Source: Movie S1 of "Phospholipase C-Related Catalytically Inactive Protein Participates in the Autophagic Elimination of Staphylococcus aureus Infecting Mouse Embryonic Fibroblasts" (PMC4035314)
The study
The authors infect mouse embryonic fibroblasts (MEFs), which are not professional phagocytes, with S. aureus and test whether PRIP, a protein that binds the autophagy protein LC3, affects how autophagy handles the bacteria. They compare wild-type MEFs with MEFs lacking PRIP1 and PRIP2.

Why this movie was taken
It is the wild-type half of a live-imaging comparison. MEFs transiently express mRFP-GFP-LC3, which labels autophagosome membranes. GFP is quenched in acidic compartments while mRFP is not, so non-acidic LC3 structures look yellow (red plus green) and acidic ones (autolysosomes) look red. Cells were incubated with S. aureus strain MW2 for 1.5 h, then extracellular bacteria were killed with lysostaphin. No separate bacterial label is described for this movie. Single panel, fluorescence microscope, one image every 90 s; the printed clock (h:min:s) gives time after infection, 03:00:00 to 06:15:00. The length of the white scale bar is not stated.

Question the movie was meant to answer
In infected wild-type cells, what happens to LC3-labelled structures over time, and does their colour, and so their acidity, change?

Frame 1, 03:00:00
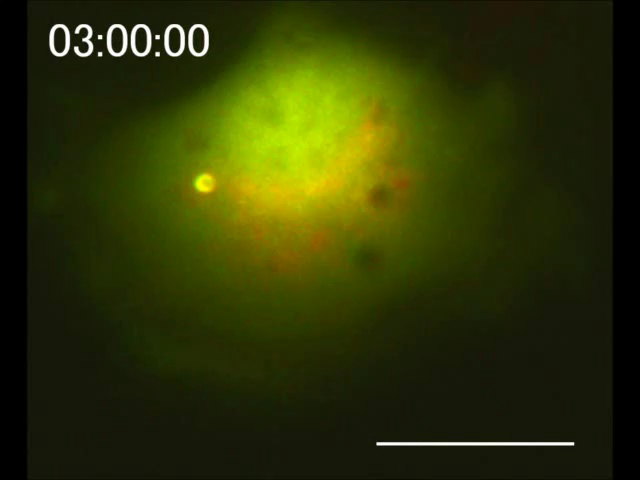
A wild-type fibroblast that has taken up S. aureus can tag bacteria, or the damaged vacuoles holding them, for autophagy. Cytosolic LC3 is joined to lipid and inserted into the membrane that encloses the cargo, and fusion with lysosomes then normally acidifies the compartment and delivers hydrolases. S. aureus is known in other cells to block this last step and use the compartment as a niche. The tandem reporter tests which path is taken: acid quenches GFP while mRFP persists, so a maturing autophagosome should lose GFP first.

At 3 h, the cell holds most of its LC3 as a diffuse pool, brightest in a rounded area that is probably the nucleus and the thick cytoplasm around it. One compartment has concentrated LC3 on its boundary, a compact ring with a dimmer centre carrying both GFP and mRFP, so it is not yet strongly acidic. Its cargo is probably one or a few cocci, but the bacteria are unlabelled. Blurred mRFP-rich patches beside the presumed nucleus suggest that some LC3 has already reached acidic lysosomes, perhaps through basal autophagy. Dark, LC3-excluding pockets are probably vacuoles without an LC3 coat; whether they hold bacteria cannot be told. The ring is the structure to follow for GFP loss.

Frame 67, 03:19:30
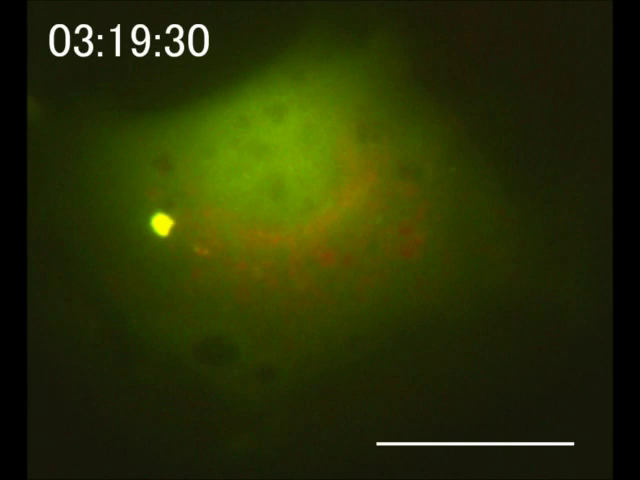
The cell has loaded far more LC3 onto the compartment, but the compartment has not become strongly acidic. The images stamped 03:00–03:03 reappear at 03:07:30–03:10:30, so the first ten minutes cannot show a trend. The ring then dims to roughly half its contrast at 03:12, in GFP and mRFP together, and recovers by 03:15. It opens into a thick horseshoe at 03:18 and by 03:19:30 is an intense, angular body with its centre filled or hidden by glare and at least twice the GFP it had at 03:10:30. Matched changes in both fluorophores argue against acid quenching; the brief dip could be LC3 release or focus. The rise within minutes suggests a new wave of LC3 lipidation or wrapping by LC3-bearing membranes, perhaps because toxin damage to the vacuole exposed bacteria or sugars to the cytosol. That trigger is a guess. The signal is saturated, so modest GFP quenching could be missed.

The diffuse LC3 pool dims, at least partly through bleaching, exposing mRFP-rich granules in a crescent around the smooth presumed nucleus. These are probably older autolysosomes becoming easier to see rather than a wave of new acidification.

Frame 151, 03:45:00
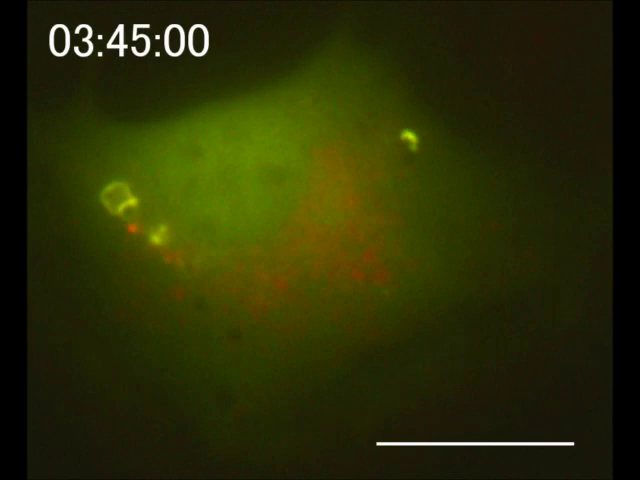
The cell is now coating additional compartments with LC3, and the large ones still keep their GFP. A dark, uncoated vacuole beside the original body seems to gain a faint rim near 03:27 and is a clear ring by 03:31:30. This suggests LC3 was added to an existing vacuole, perhaps after damage, although an autophagosome closing around it would look similar. From 03:42 the ring carries a bright bar on one side, probably a smaller LC3 compartment docking with it or overlapping it. Across the nucleus, a second, faint ring appears by 03:36, then contracts into a bright crescent.

The original body stays intense but becomes smaller after 03:33: it is lobed by 03:39 and sheds bright fragments by 03:40:30, while GFP and mRFP fall together by about a third, so break-up fits better than acidification. Its further dimming at 03:45 is confined to one image and cannot yet be read as coat loss. Its split into GFP and mRFP sides at 03:25:30–03:28:30 is probably movement between exposures.

An mRFP-rich punctum, probably a small autolysosome, shows first as a corner of the body at 03:33–03:34:30 and is separate by 03:36. It may have budded from the body, though an autolysosome that had docked there would look the same.

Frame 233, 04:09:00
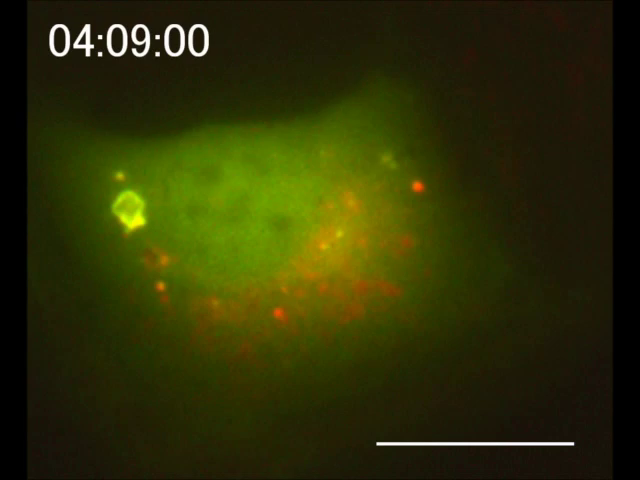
The cell now acidifies its first LC3 compartments while its largest one stays non-acidic. The clearest case lies across the nucleus. There the crescent compacts into a GFP- and mRFP-bright spot by 03:54, dims, and from 04:01:30 turns mRFP-biased, its GFP relative to mRFP falling to about half of what it was at 03:52:30 by 04:03. At 04:07:30 a bright, nearly GFP-free punctum emerges from it, touching a faint GFP-positive remnant, and has moved clear by 04:09. The punctum is probably the compartment's acidified product, formed within about 10 min of lysosome fusion or pump assembly, which are not seen. An autolysosome arriving at the same place is less likely because the mRFP-biased stage comes first.

The original body recovers from its 03:45 dip at 03:46:30–03:48 with both fluorophores, meets mRFP-rich puncta by 03:52:30, and from 04:00 its site holds mainly mRFP-rich dots and a dim ring. This may be a second acidification, but incoming autolysosomes could have replaced the fragments.

The ringed vacuole behaves differently. It shrinks and its coat thickens by 03:57 as LC3-bright beads settle on it, yet it keeps GFP at 04:09. Nearby LC3 membranes probably merged with it or folded around it, and it either has not fused with lysosomes or is too leaky to hold acid.

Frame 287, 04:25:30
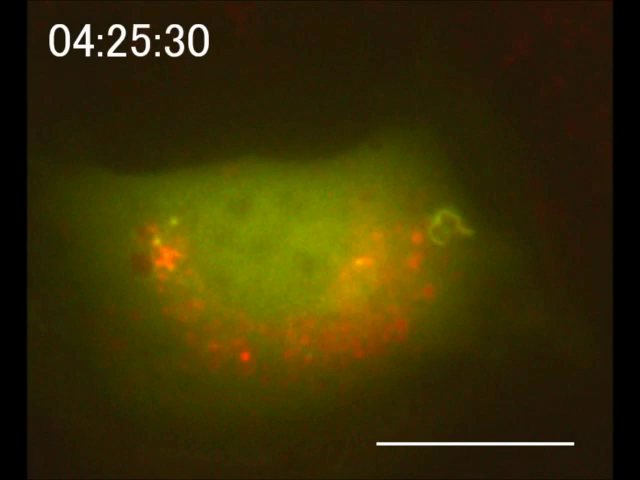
The cell now acidifies its largest LC3 compartment, so that vacuole's maturation was delayed rather than permanently blocked. The ring keeps strong GFP through 04:18, when it becomes lobed and internally divided, then loses GFP much faster than mRFP: the ratio falls about fivefold between 04:18 and 04:24, leaving a mainly mRFP-bearing cluster. mRFP-rich puncta gather beside it first, so lysosome fusion, or repair of a leaky membrane that lets it hold acid, probably drives the change. Whether cargo is being killed or digested is not shown. At 04:25:30 the mRFP signal steps up everywhere, even outside the cell, which is an imaging change; the cluster had shifted before it, and cytosolic GFP stays constant across it.

A large LC3-poor vacuole appears nearer the cell edge at 04:10:30; what is probably the same vacuole lies smaller beside the nucleus from 04:13:30, resembling a shrinking macropinosome. It gains at most a faint rim.

Across the nucleus, the GFP-positive remnant persists as faint LC3 wisps, becomes a cup by 04:18 and a larger lobed ring with a tail by 04:25:30. The mRFP punctum touches it at 04:15–04:16:30 and then lies apart, while the growing ring keeps its GFP. The cell is thus building a new non-acidic LC3 compartment where an acidic one has just left.

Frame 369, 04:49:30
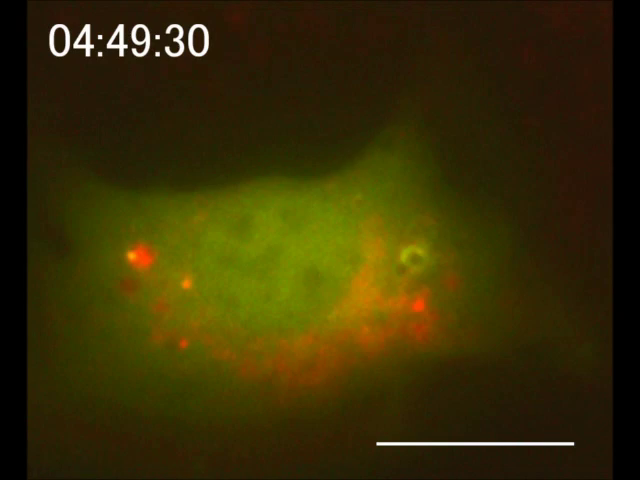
The acidified compartment beside the nucleus now looks like a stable autolysosome, while the LC3 compartment across the nucleus still has not acidified. The mRFP-bearing cluster draws together into one compact body by 04:39 and regains no broad GFP signal; it then shows mostly as a dark gap in the GFP of the surrounding cytosol. This supports real quenching and suggests that the fragments fused, or packed tightly, within a membrane able to hold acid. A small punctum carrying both GFP and mRFP accompanies it from 04:30, drifting off by 04:33, returning by 04:34:30 and moving around its surface, with brief fading at 04:36–04:37:30, 04:42 and 04:48 when it probably leaves the focal plane. It is probably a younger autophagosome that stays close without fusing. The neighbouring dark vacuole stays free of a clear LC3 coat.

The opposite ring looks faint and blurred at 04:33–04:37:30, then sharp and bright by 04:39 with GFP intact. The autolysosome blurs too at 04:36–04:37:30, so focus probably explains at least part of this. A smaller LC3-lined chamber adjoins it at 04:39–04:49:30, so the compartment is several vacuoles or one that is being divided. Bright mRFP puncta pass close by without visible GFP loss, so proximity to acidic compartments is not enough; fusion, or a sealed membrane, may be what is missing.

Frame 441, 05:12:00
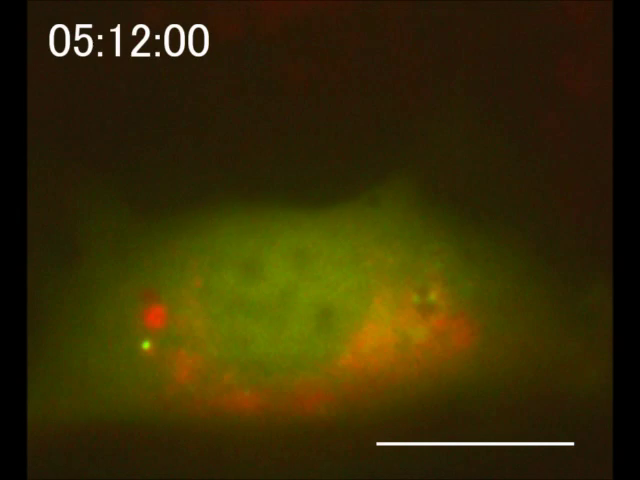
The mature autolysosome holds its acid while its small non-acidic companion stays unfused. The autolysosome remains mRFP-only and keeps a lobed, often four-cornered outline; it looks rounder only at 04:58:30, 05:07:30 and 05:12, when blur increases, so no rearrangement of its membranes need be inferred. The lobes may reflect packed contents or several joined vesicles, but the bacteria are unlabelled.

The companion punctum, present since 04:30, fades at 04:54–04:57, probably out of focus, and is bright again by 05:00. It keeps GFP and mRFP in near-equal measure whenever both channels catch it in the same place and focus. Its GFP-dominant moments, as at 05:07:30 and 05:12, last one image and probably reflect movement or focus between exposures. It is probably an autophagosome that has stayed non-acidic for about 40 min beside an acidic compartment, so contact alone does not deliver acid.

Across the nucleus, the compartment becomes several adjoining LC3-walled chambers by 04:51–04:52:30, one of them faint, suggesting that neighbouring vacuoles were coated or one vacuole was subdivided. One wall thickens into a bright patch by 05:01:30–05:04:30, and by 05:12 only GFP-bearing spots are clear around dark lumens. That last image is blurred, so coat loss cannot be separated from focus, but no mRFP-only stage appears. The cell also retracts its pointed edge as the nucleus shifts with it.

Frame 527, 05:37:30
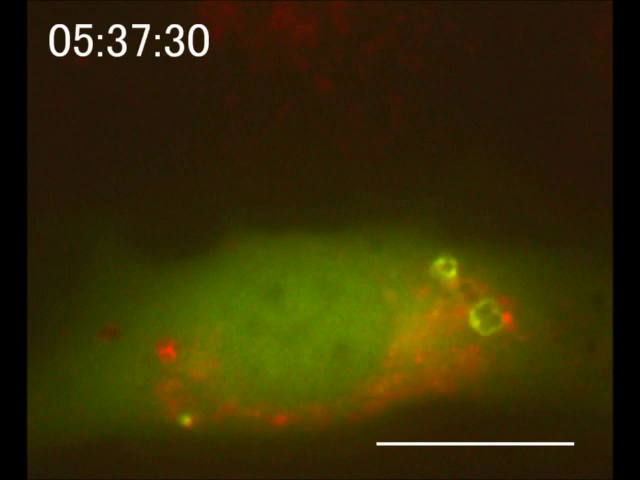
The cell is coating vacuoles with LC3 again across the nucleus, and at least one of them now loses its GFP quickly. One ring is clear by 05:15 beside a dark, barely coated vacuole. That neighbour gains a partial rim at 05:24 and a full coat by 05:27, which supports LC3 being added to an existing vacuole, perhaps after membrane damage. The two rings sit side by side, both GFP-positive, until 05:31:30. At 05:33 the first has lost most of its GFP and remains only as a dim, mRFP-biased outline around a dark lumen, seen again from 05:34:30 to 05:37:30, while the newly coated one persists as a larger, angular ring. The pair therefore probably did not merge: one acidified, or shed much of its coat, within 90 s, and the other did not. The signal left on it is weak, so acidification is likely rather than certain.

LC3 spots nearer the cell edge gather into a further, thick-walled ring by 05:37:30. An mRFP-only punctum lies against the larger ring from 05:34:30, yet its coat keeps GFP, so contact has not led to visible quenching.

The older autolysosome stays mRFP-only and lobed. Its companion punctum moves away by 05:24 without fusing and still carries both fluorophores, so it was not committed to docking.

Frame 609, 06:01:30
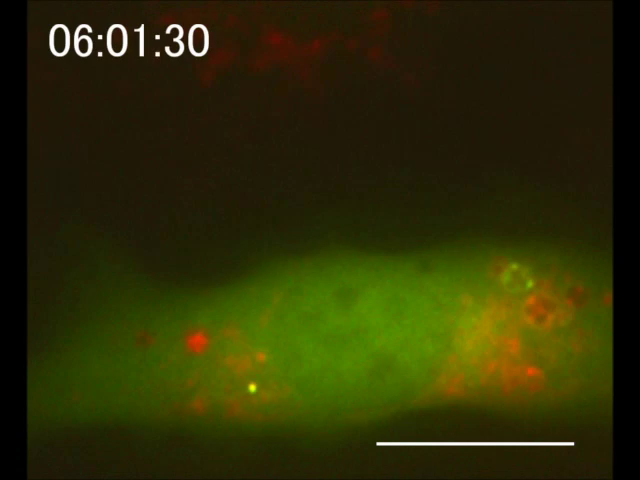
The cell now appears to acidify the larger LC3 compartment across the nucleus, so its resistance, like that of the first large vacuole, was a delay. Its ring keeps GFP through 05:43:30, then is only faintly GFP-positive in the next image, 90 s later. Its mRFP outline is still there in the same place at 05:45 and about as strong as before, which points to quenching rather than coat loss. It persists to 06:01:30 as an mRFP-rich rim around several dark lumens. The smaller GFP-positive ring also dims at 05:45 but has recovered by 05:48, whereas this one has not, so focus alone does not explain the change. The mRFP-only punctum that had touched the ring is no longer a separate dot at 05:45, when an mRFP-rich mass lies against the ring; it may have fused, but fusion is not seen. Acid can quench only enclosed GFP, so the retained mRFP fits LC3 on the inside of an engulfing autophagosome better than a coat solely on the vacuole's outer surface.

The vacuole that lost GFP at 05:33 lies close by with a similar mRFP-rich edge, so neighbouring compartments have switched about 12 min apart. The smaller ring changes shape and thins to a spotted coat but keeps GFP, so each compartment matures on its own schedule. The older autolysosome stays mRFP-only; the GFP-positive punctum remains separate and unacidified, its split at 05:49:30 probably reflecting movement between exposures.

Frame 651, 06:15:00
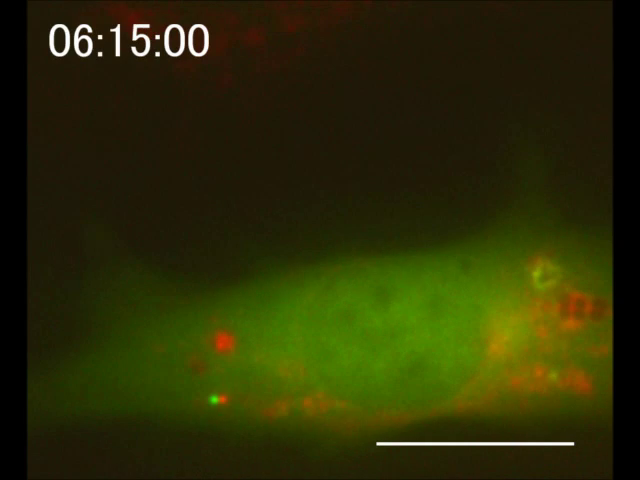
The cell ends the movie with acidified and non-acidic LC3 compartments side by side, so maturation is asynchronous rather than globally blocked. Across the nucleus, the recently quenched compartment regains no GFP over these 13 min, which supports lasting acidification. Its mRFP-rich walls still separate several dark lumens, and by 06:12 a similar neighbouring vacuole lies against it, docked or merely packed close. The lumens could hold cocci, but without a bacterial label neither their presence nor their killing can be judged.

The smaller ring still carries GFP: its coat opens into a cup at 06:06, then tightens and thickens by 06:15, suggesting continued membrane remodelling without quenching. A GFP-positive punctum emerges among nearby mRFP granules by 06:10:30 and persists, probably a new autophagosome.

The older autolysosome stays mRFP-only. The mobile punctum's final split into GFP and mRFP spots probably reflects movement between exposures, not acidification. Meanwhile, the cell extends a thin process from its edge, so it remains motile.

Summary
A cell that detects bacteria or damaged vacuoles can enclose them in LC3-bearing membrane, then fuse the compartment with lysosomes to acidify it. The tandem reporter shows this as GFP loss with mRFP retained. This fibroblast began with one compact GFP- and mRFP-positive ring, which brightened sharply by 03:19:30 and broke up from 03:39. A neighbouring vacuole gained an LC3 coat by 03:31:30, kept GFP through 04:18, then became mainly mRFP-positive by 04:24. It condensed into an mRFP-only body, probably an autolysosome, that lasted until 06:15. Across the nucleus, a ring that formed by 03:36 compacted, turned mRFP-biased by 04:03 and released an mRFP-only punctum at 04:07:30, while its GFP-positive remnant was followed by new rings. Of two adjoining rings there, one lost most of its GFP at 05:33 and the other at 05:45. A smaller ring, present by 05:37:30, still carried GFP at 06:15, as did a punctum seen from 04:30. The cell thus formed and matured LC3 compartments repeatedly and asynchronously.

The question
The movie largely answers this. LC3 structures form as GFP- and mRFP-positive rings, remodel, and in at least three cases lose GFP selectively, indicating acidification. The clearest is the first large vacuole, whose GFP relative to mRFP falls about fivefold between 04:18 and 04:24 and does not return. The others are the compact body across the nucleus (04:01:30–04:07:30) and the larger ring there (05:43:30–05:45); its neighbour at 05:33 is probably a fourth. Across the cell, the area of bright mRFP-only structures rises roughly tenfold between the first hour and 04:30, then stays high. Diffuse GFP persists, so bleaching alone cannot explain these local changes. In the companion movie of a PRIP-deficient cell, LC3 rings and bodies also form, but they stay GFP-positive and the mRFP-only area stays low to the end. That is what a failure to acidify would look like, but it is one cell of each type. Bacteria are unlabelled, so the movie cannot show what was enclosed or killed.

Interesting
1. Dark vacuoles seem to gain LC3 in place (03:27–03:31:30, 05:24–05:27), yet later lose GFP while keeping mRFP. LC3 may first mark a damaged vacuole, which is then engulfed. I am moderately sure of the coating, unsure of the engulfment. LC3 can also be joined to single membranes, which needs the ATG16L1 WD40 domain (PMC5813257), so labelled bacteria, galectin-3, correlative electron microscopy, and FIP200 loss versus an ATG16L1 WD40 mutant would test this.

2. The first large vacuole stays non-acidic for about 45 min, then loses most of its GFP within about 6 min; the later rings change within about 90 s. Fusion or resealing may act as a switch. The delay is clear, its cause a guess. LAMP1 and a pH probe, with α-toxin-deficient bacteria or ESCRT depletion, could separate leakage from blocked fusion.

3. Contact does not ensure fusion: what is probably one GFP-positive punctum accompanies the autolysosome from 04:30 to about 05:20, then leaves and still carries GFP near the end. It may lack fusion machinery. Separation is fairly certain, the explanation tentative. Imaging syntaxin 17 with LAMP1 would test whether recruitment predicts fusion.

